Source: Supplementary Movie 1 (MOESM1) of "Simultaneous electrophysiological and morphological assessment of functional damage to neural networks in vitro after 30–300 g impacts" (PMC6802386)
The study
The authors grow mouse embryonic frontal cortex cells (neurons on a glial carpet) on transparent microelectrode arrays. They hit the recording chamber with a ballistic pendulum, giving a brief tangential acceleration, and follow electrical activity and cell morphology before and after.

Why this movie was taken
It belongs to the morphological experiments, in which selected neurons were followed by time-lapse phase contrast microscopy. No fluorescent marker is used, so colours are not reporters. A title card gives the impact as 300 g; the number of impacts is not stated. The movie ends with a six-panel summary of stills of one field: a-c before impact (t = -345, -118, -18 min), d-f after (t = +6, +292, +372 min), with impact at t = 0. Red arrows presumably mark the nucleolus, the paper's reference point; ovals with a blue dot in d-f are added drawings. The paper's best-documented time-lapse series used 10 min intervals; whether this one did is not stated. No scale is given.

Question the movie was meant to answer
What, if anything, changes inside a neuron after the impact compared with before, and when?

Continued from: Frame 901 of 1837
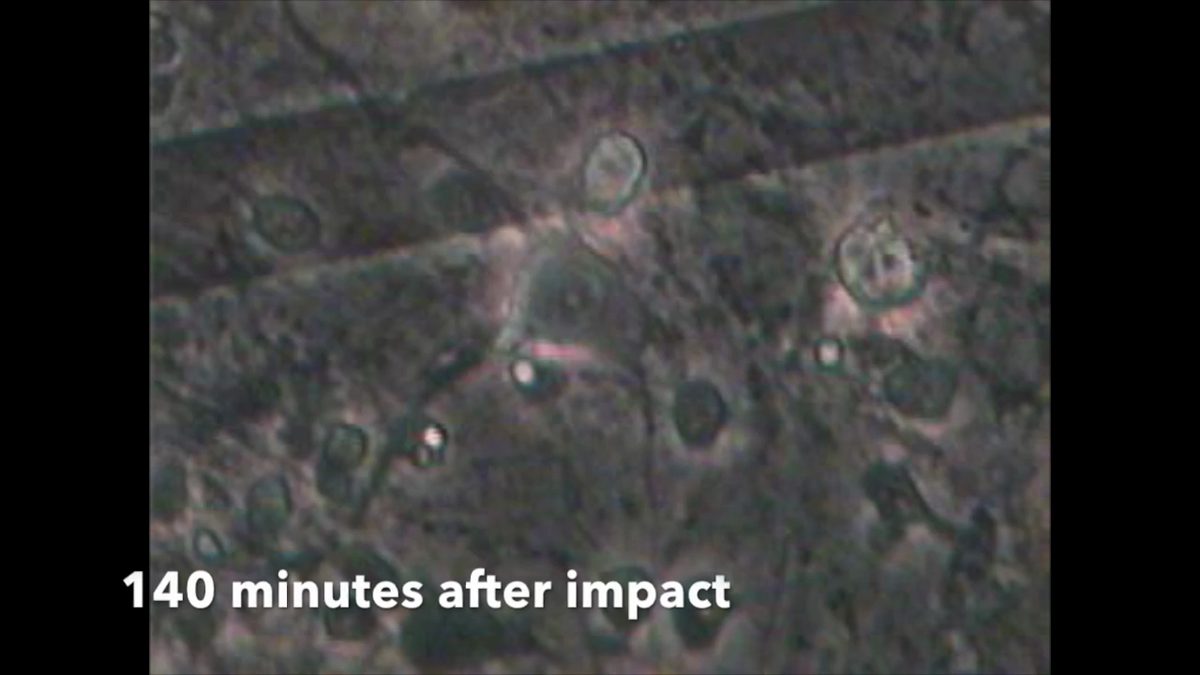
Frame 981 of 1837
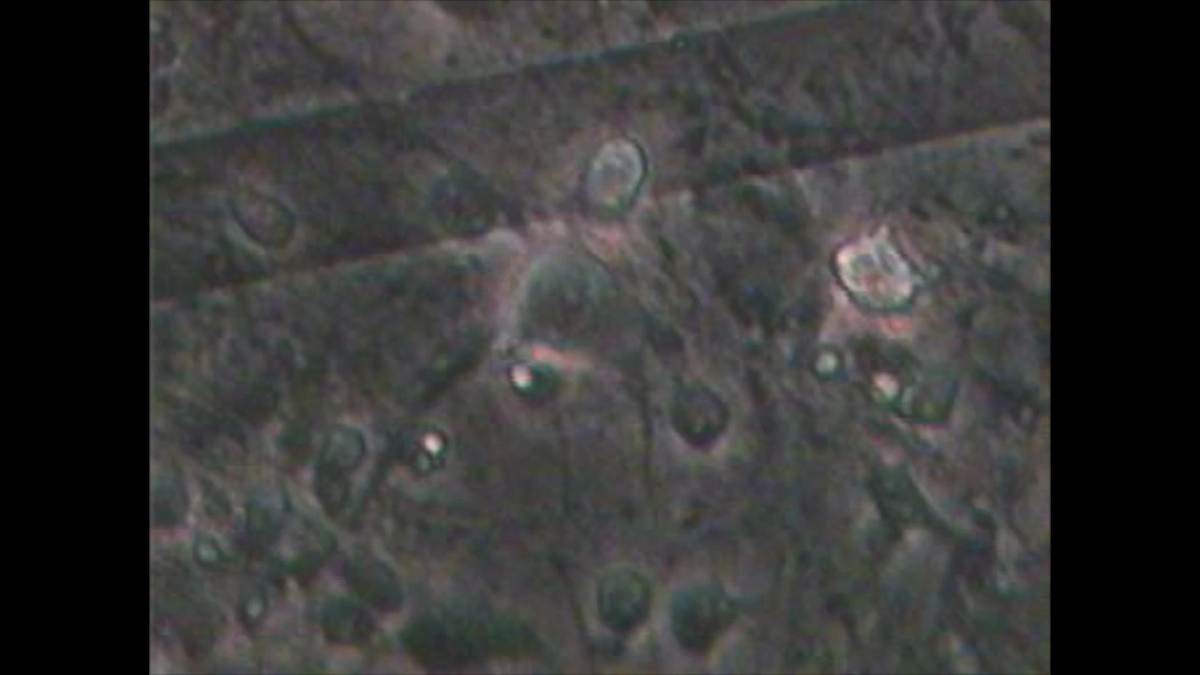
The central neuron's nucleolus keeps advancing and by 160 minutes has crossed the middle of the nucleus, about half a nuclear width from where it lay at 60 minutes. Its heading has changed: earlier it drifted partly toward the angular cell, and now it moves almost straight toward the band, so its path is curving as a rotation would make it do. The spot is fainter because the whole field is softer, so its position is less certain than before. The soma still sits against the band edge with the bright body at its far side.

The angular cell carries its contraction further: its rounded body becomes smaller, brighter and jagged along the margin facing the band. A thicker, less spread body would look brighter in phase contrast, so cortical contraction, and perhaps blebbing, is probably continuing. Cell stress or early death is more plausible than before, though recovery remains possible. A new bright body lies on the dark cell just beneath it, perhaps a shed fragment or drifting debris. The small cell on the band has moved farther from the neuron and become narrower, consistent with continued migration.

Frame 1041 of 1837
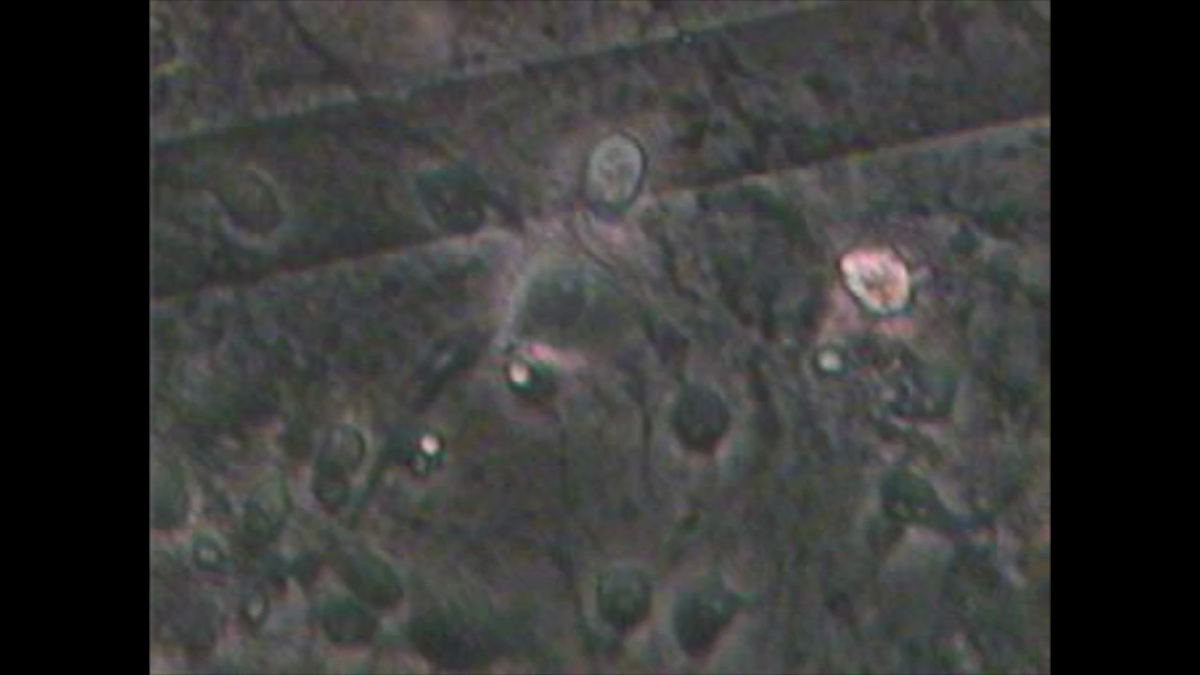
The central neuron's nucleolus has now entered the half of the nucleus facing the band. At 180 minutes the faint spot lies a little over half a nuclear width from its position at 60 minutes, and it has begun to swing back from the angular cell's side. Treated as a turn, its curved path since 60 minutes amounts to somewhat more than a quarter-turn, about 115 degrees in projection, though pivot and tilt are unknown. The soma keeps its place at the band edge, so this is movement inside an attached cell.

The angular cell contracts further into a small, compact, very bright body with a smoother outline, having lost most of its jagged margin. Continued actomyosin contraction and detachment would make it thicker and brighter. Three successive time points of shrinkage without recovery make early death more likely, although rounding alone cannot show that its membrane has failed or that the impact caused it. The bright body on the dark cell beneath it is gone, leaving a granular patch, so it was probably loose debris or a short-lived bleb. The teardrop cell's body has become rounder and more distinct.

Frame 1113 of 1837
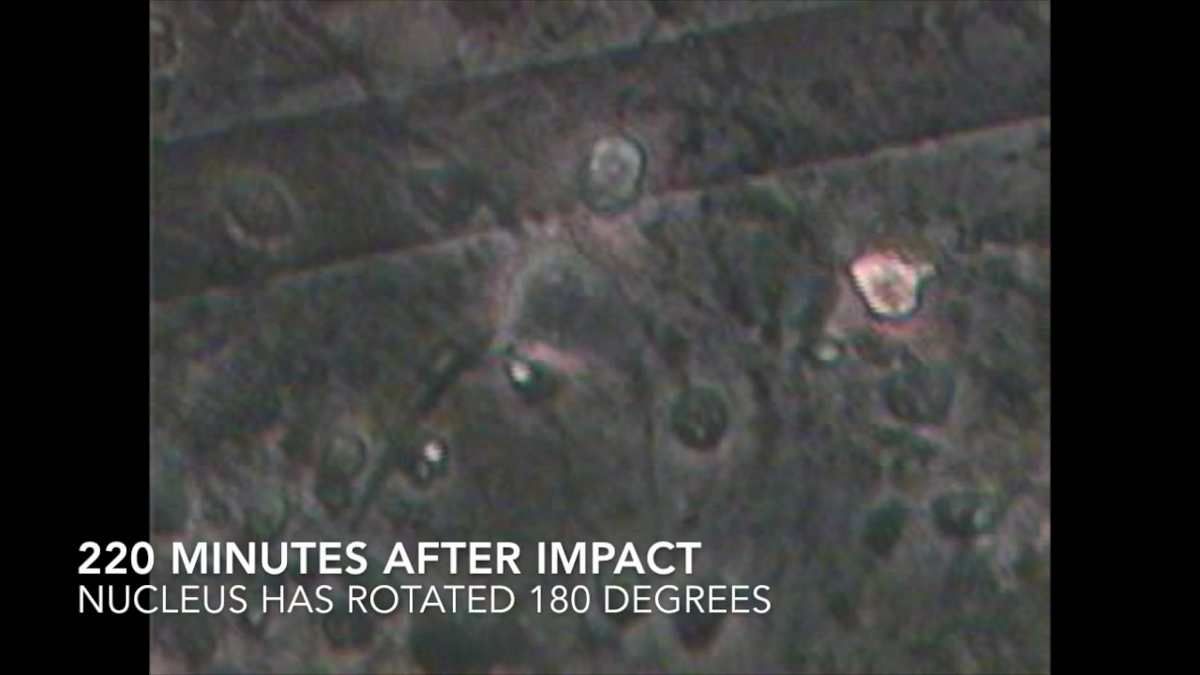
The central neuron's nucleolus has reached the side of the nucleus facing the band, and by 220 minutes the authors report a 180-degree turn. The visible path agrees roughly: the faint spot was still moving toward the band at 200 minutes, and by 220 it lies about two-thirds of a nuclear width from its position at 60 minutes, having followed an arc of about 160 degrees. That averages near one degree per minute, far too slow for recoil and plausible for microtubule motors working through Nesprin-2 tethers, which no marker here reports. The soma stays against the band edge, so the turn happened inside an anchored cell. A tilted axis, or nucleolar movement within the nucleus, remains possible because the spot passed near the nucleus's middle, and timing alone does not prove impact caused it.

The angular cell stays compact and bright, with short projections. The teardrop cell's body has moved along its tail by 200 minutes, separating it from a dark body that already lay beneath the tail, so the pair comes from one cell moving rather than from division.

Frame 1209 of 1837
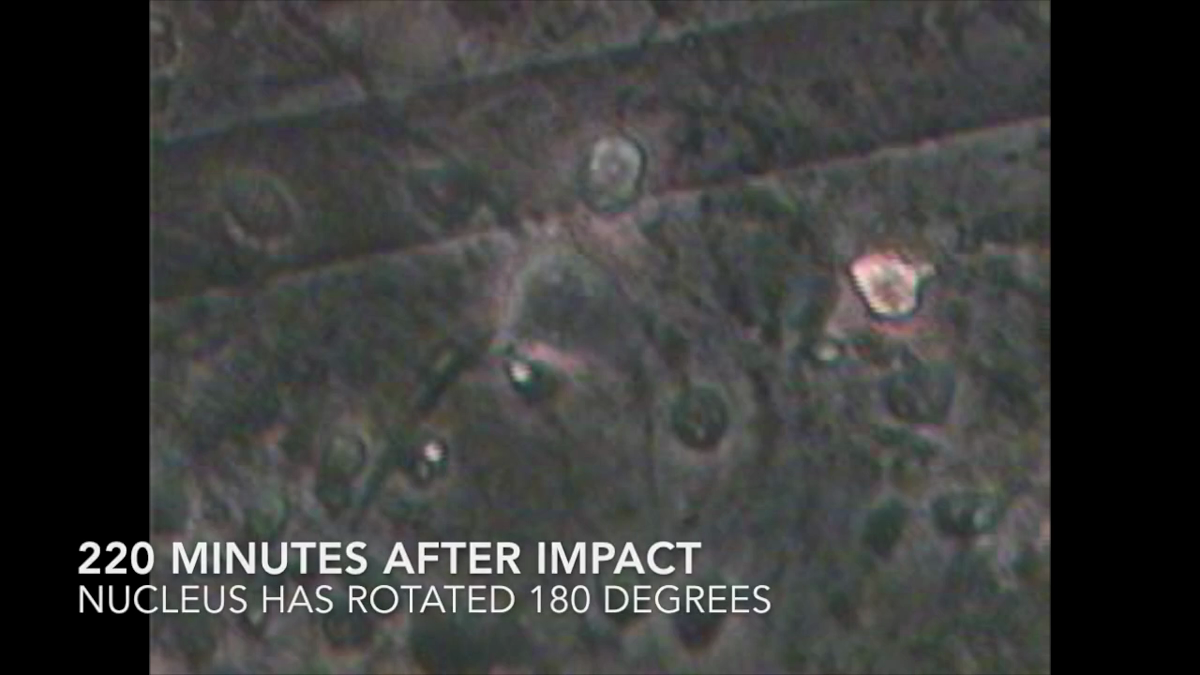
The culture shows no new behaviour here, because the movie is holding the 220-minute still under the caption reporting a 180-degree turn. The unchanged soma, compact bright angular cell and separated dark bodies therefore do not show that the nucleus has stopped turning or that the cells have settled.

The central neuron's nucleolus remains a faint spot in the half of the nucleus facing the band, where a half-turn would place it. A later time point could show whether the nucleus holds this orientation, as it might if its anchors re-formed, or keeps turning, as it might if motor pulls stayed unbalanced.

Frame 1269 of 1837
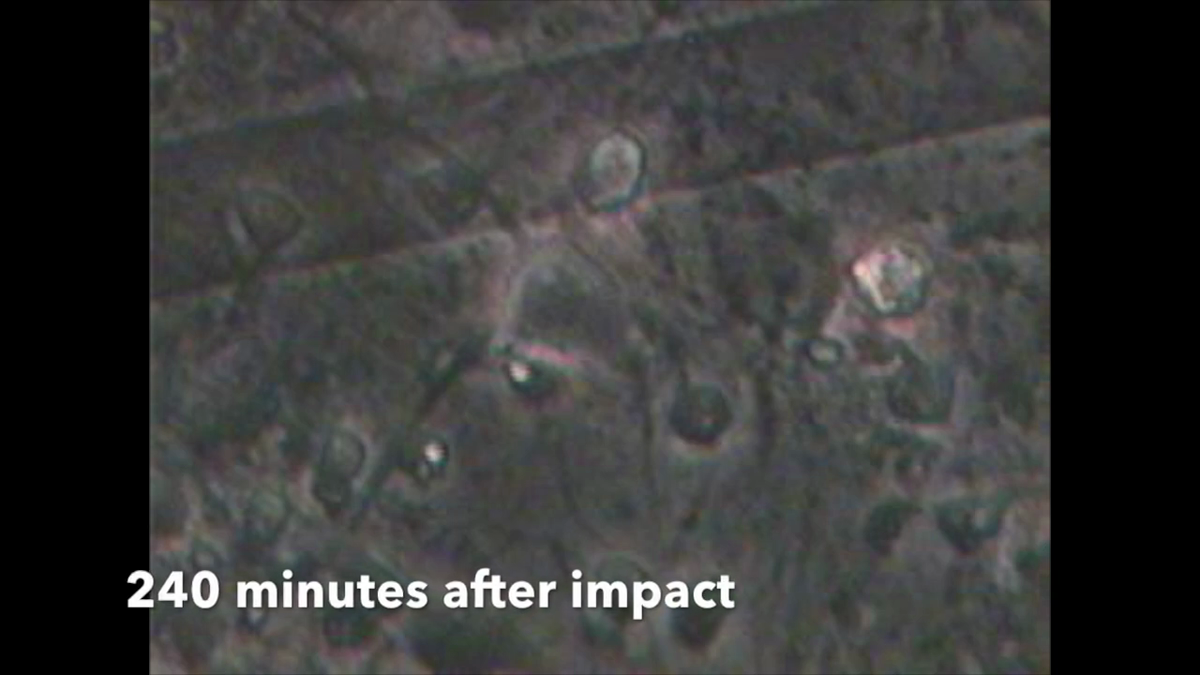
The central neuron's nucleolus probably keeps moving in the same sense by 240 minutes. The faint spot remains on the side of the nucleus facing the band but has shifted along it, away from the angular cell, by nearly a fifth of the nuclear width since 220 minutes. Along its curved path this brings the total to about 190 degrees since 60 minutes, so motor pulls may still be unbalanced, although the spot is faint enough that the last step is uncertain. The soma stays against the band edge with the bright body at its far side, so its adhesions appear to hold.

The angular cell changes most among the neighbours, from a very bright, compact body with projections to a rounder, slightly dimmer one with a mottled interior. It has probably pulled in its projections and may be blebbing or breaking up internally, which fits early death, but a different focal plane could also reveal the mottling. It has not respread. The small cell on the band becomes more angular, with a dark extension reaching toward the band edge, probably a migratory process, though it may only have come into focus.

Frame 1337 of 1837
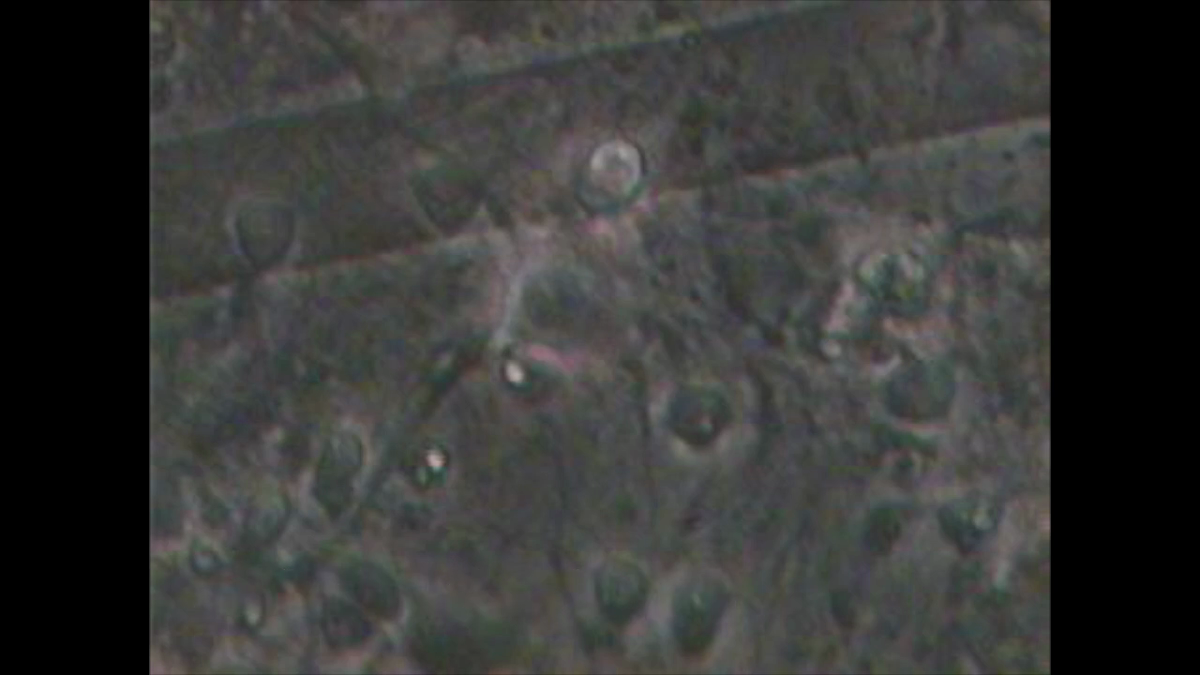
The angular cell has lost its compact, rounded form by 260 minutes: its bright body has given way to a dimmer, irregular cluster of small lobes, with material trailing toward the neighbouring small bright body. After its long contraction, this probably means blebbing and fragmentation, with brightness falling as the body flattens or its membrane leaks. It strengthens the case for death, but partial respreading remains possible, and so does a dividing glial cell, although no two daughters are visible. Nothing here ties its fate to the impact.

The central neuron stays anchored at the band edge with the bright body at its far side. A pale spot remains in the band-facing part of its nucleus, on the flank away from the angular cell, but it no longer stands out from other pale texture there. The nucleolus therefore shows no sign of returning, while any further turning cannot be measured.

The small cell on the band rounds into a shield-shaped body above a dark stalk crossing the band edge, so the extension seen at 240 minutes was probably a real process. The oval body beside the neuron becomes rounder and smaller, probably through cortical contraction.

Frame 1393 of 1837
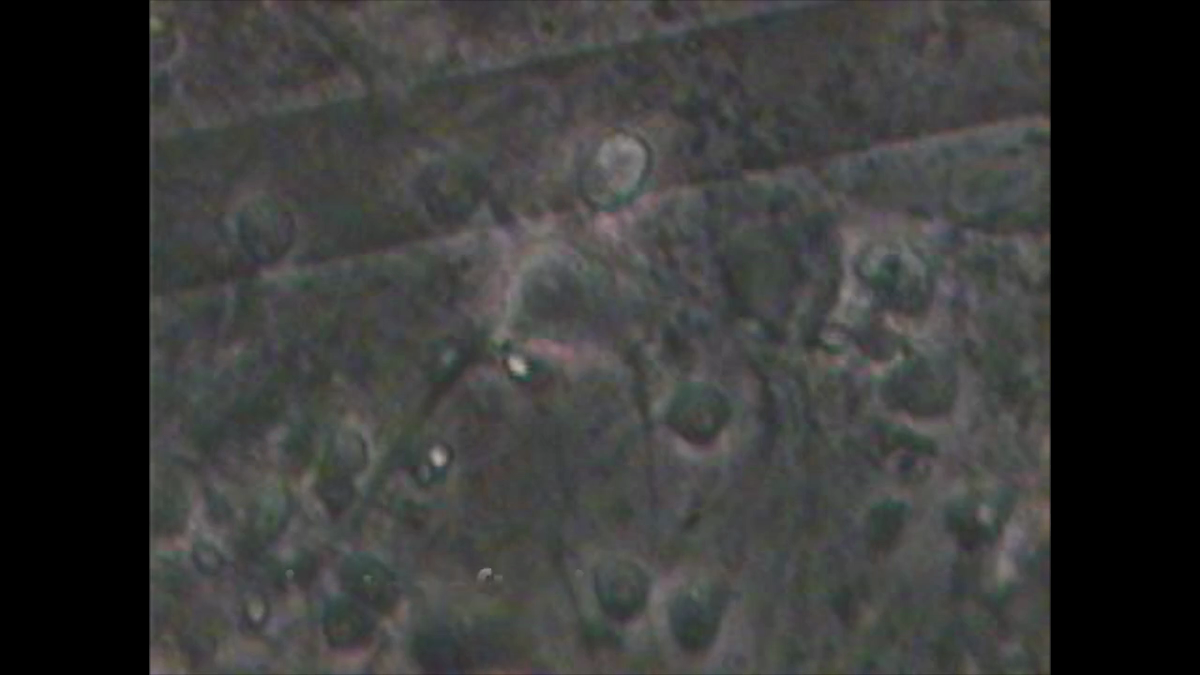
The central neuron stays anchored beside the band edge at 280 minutes, with the bright body still against its far side, so its adhesions still appear to hold. A pale spot, probably the nucleolus, lies in the band-facing half of its nucleus on the flank away from the angular cell, close to its place at 260 minutes. The nucleus therefore shows no clear further turn between these stills, which would fit pulls and anchorage coming back into balance, although the spot is weak.

The angular cell fades further, its bright lobes giving way to a darker, rounded body with a pale, uneven margin, while the trailing material thins. Loss of phase brightness fits flattening or a leaking membrane, so death remains the likelier reading, but respreading could look similar.

The oval body beside the neuron is elongated again, so the rounding at 260 minutes was transient, as its earlier shape changes were. The small cell on the band becomes more oval, and its stalk is fainter, perhaps retracting or merely out of focus. A large dark cell between the neuron and the angular cell has a clearer outline, which focus could explain.

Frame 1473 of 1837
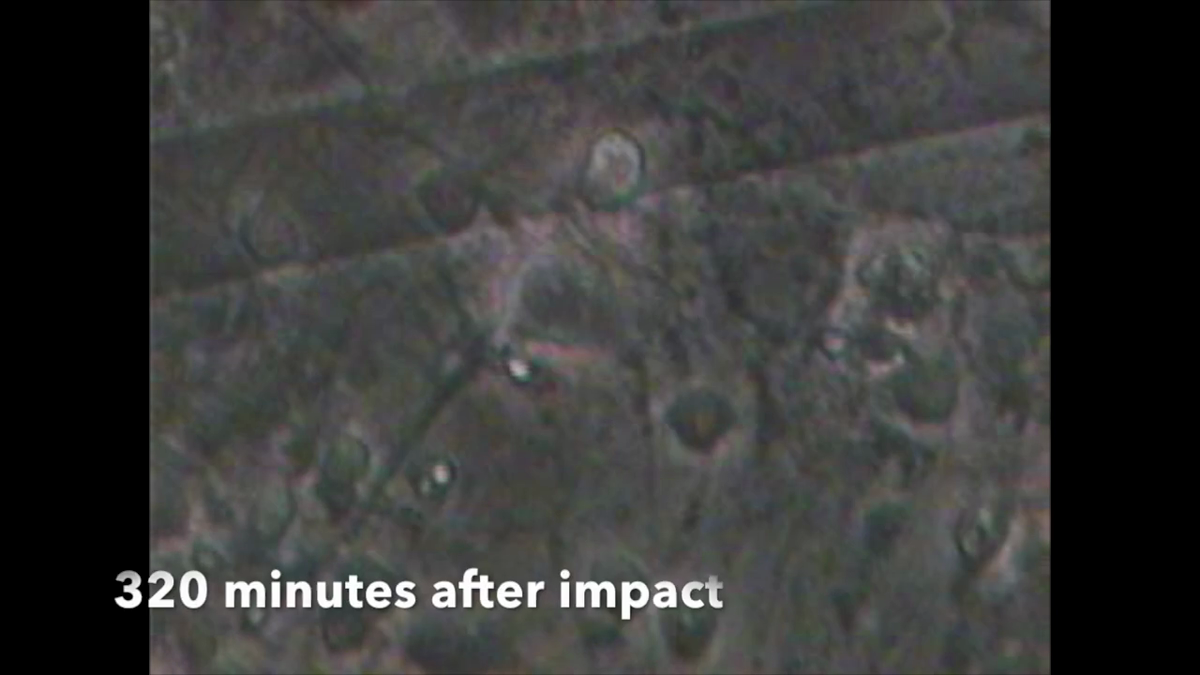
The central neuron remains anchored at the band edge through 320 minutes, with the bright body still at its far side, so its adhesions appear to hold. A pale spot, probably the nucleolus, persists in the band-facing half of its nucleus at 300 and 320 minutes, but other pale patches are as strong, so small shifts cannot be trusted. It has not visibly gone back to the far side, which favours a largely settled orientation over fast continued turning.

The angular cell shows no recovery: its dark body becomes more granular within a broad pale margin, with bright material collected just beneath it. This fits progressive breakdown, although its link to impact remains unproven.

The dark cell between the neuron and the teardrop cell's earlier place becomes broad and pointed at 300 minutes, then more compact again by 320, probably by briefly extending and retracting its cortex. The oval body beside the neuron shrinks slightly and looks mottled inside, perhaps through further contraction. The small cell on the band loses contrast and its stalk nearly disappears, consistent with flattening and retraction, or with a focus change.

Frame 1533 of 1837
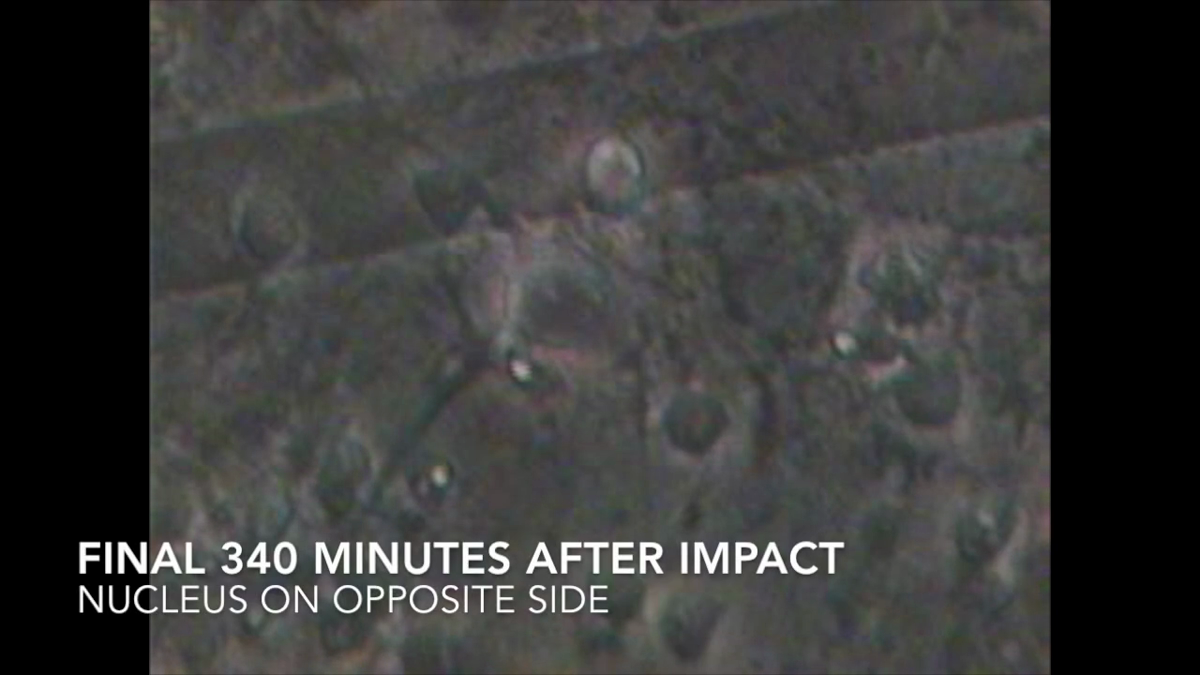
By the final time point, 340 minutes, the authors report the "nucleus on opposite side", probably meaning the nucleolus. The visible evidence agrees cautiously: a pale spot lies in the band-facing half of the central neuron's nucleus, on the flank away from the angular cell, opposite the half it occupied through the first hour. The roughly half-turned orientation has therefore probably lasted about two hours, as it would if motor pulls and anchorage had rebalanced, although the spot barely stands out from the surrounding texture. Read literally, the caption would mean the whole nucleus had moved across the soma, but its dark region keeps roughly its place. The soma also stays anchored beside the band edge.

Neighbouring cells change modestly. The dark cell between the neuron and the teardrop cell's earlier place rounds up, probably by cortical contraction, and the oval body beside the neuron becomes more evenly bright, though focus may contribute. The angular cell remains a granular mass without respreading, so it still shows no recovery.

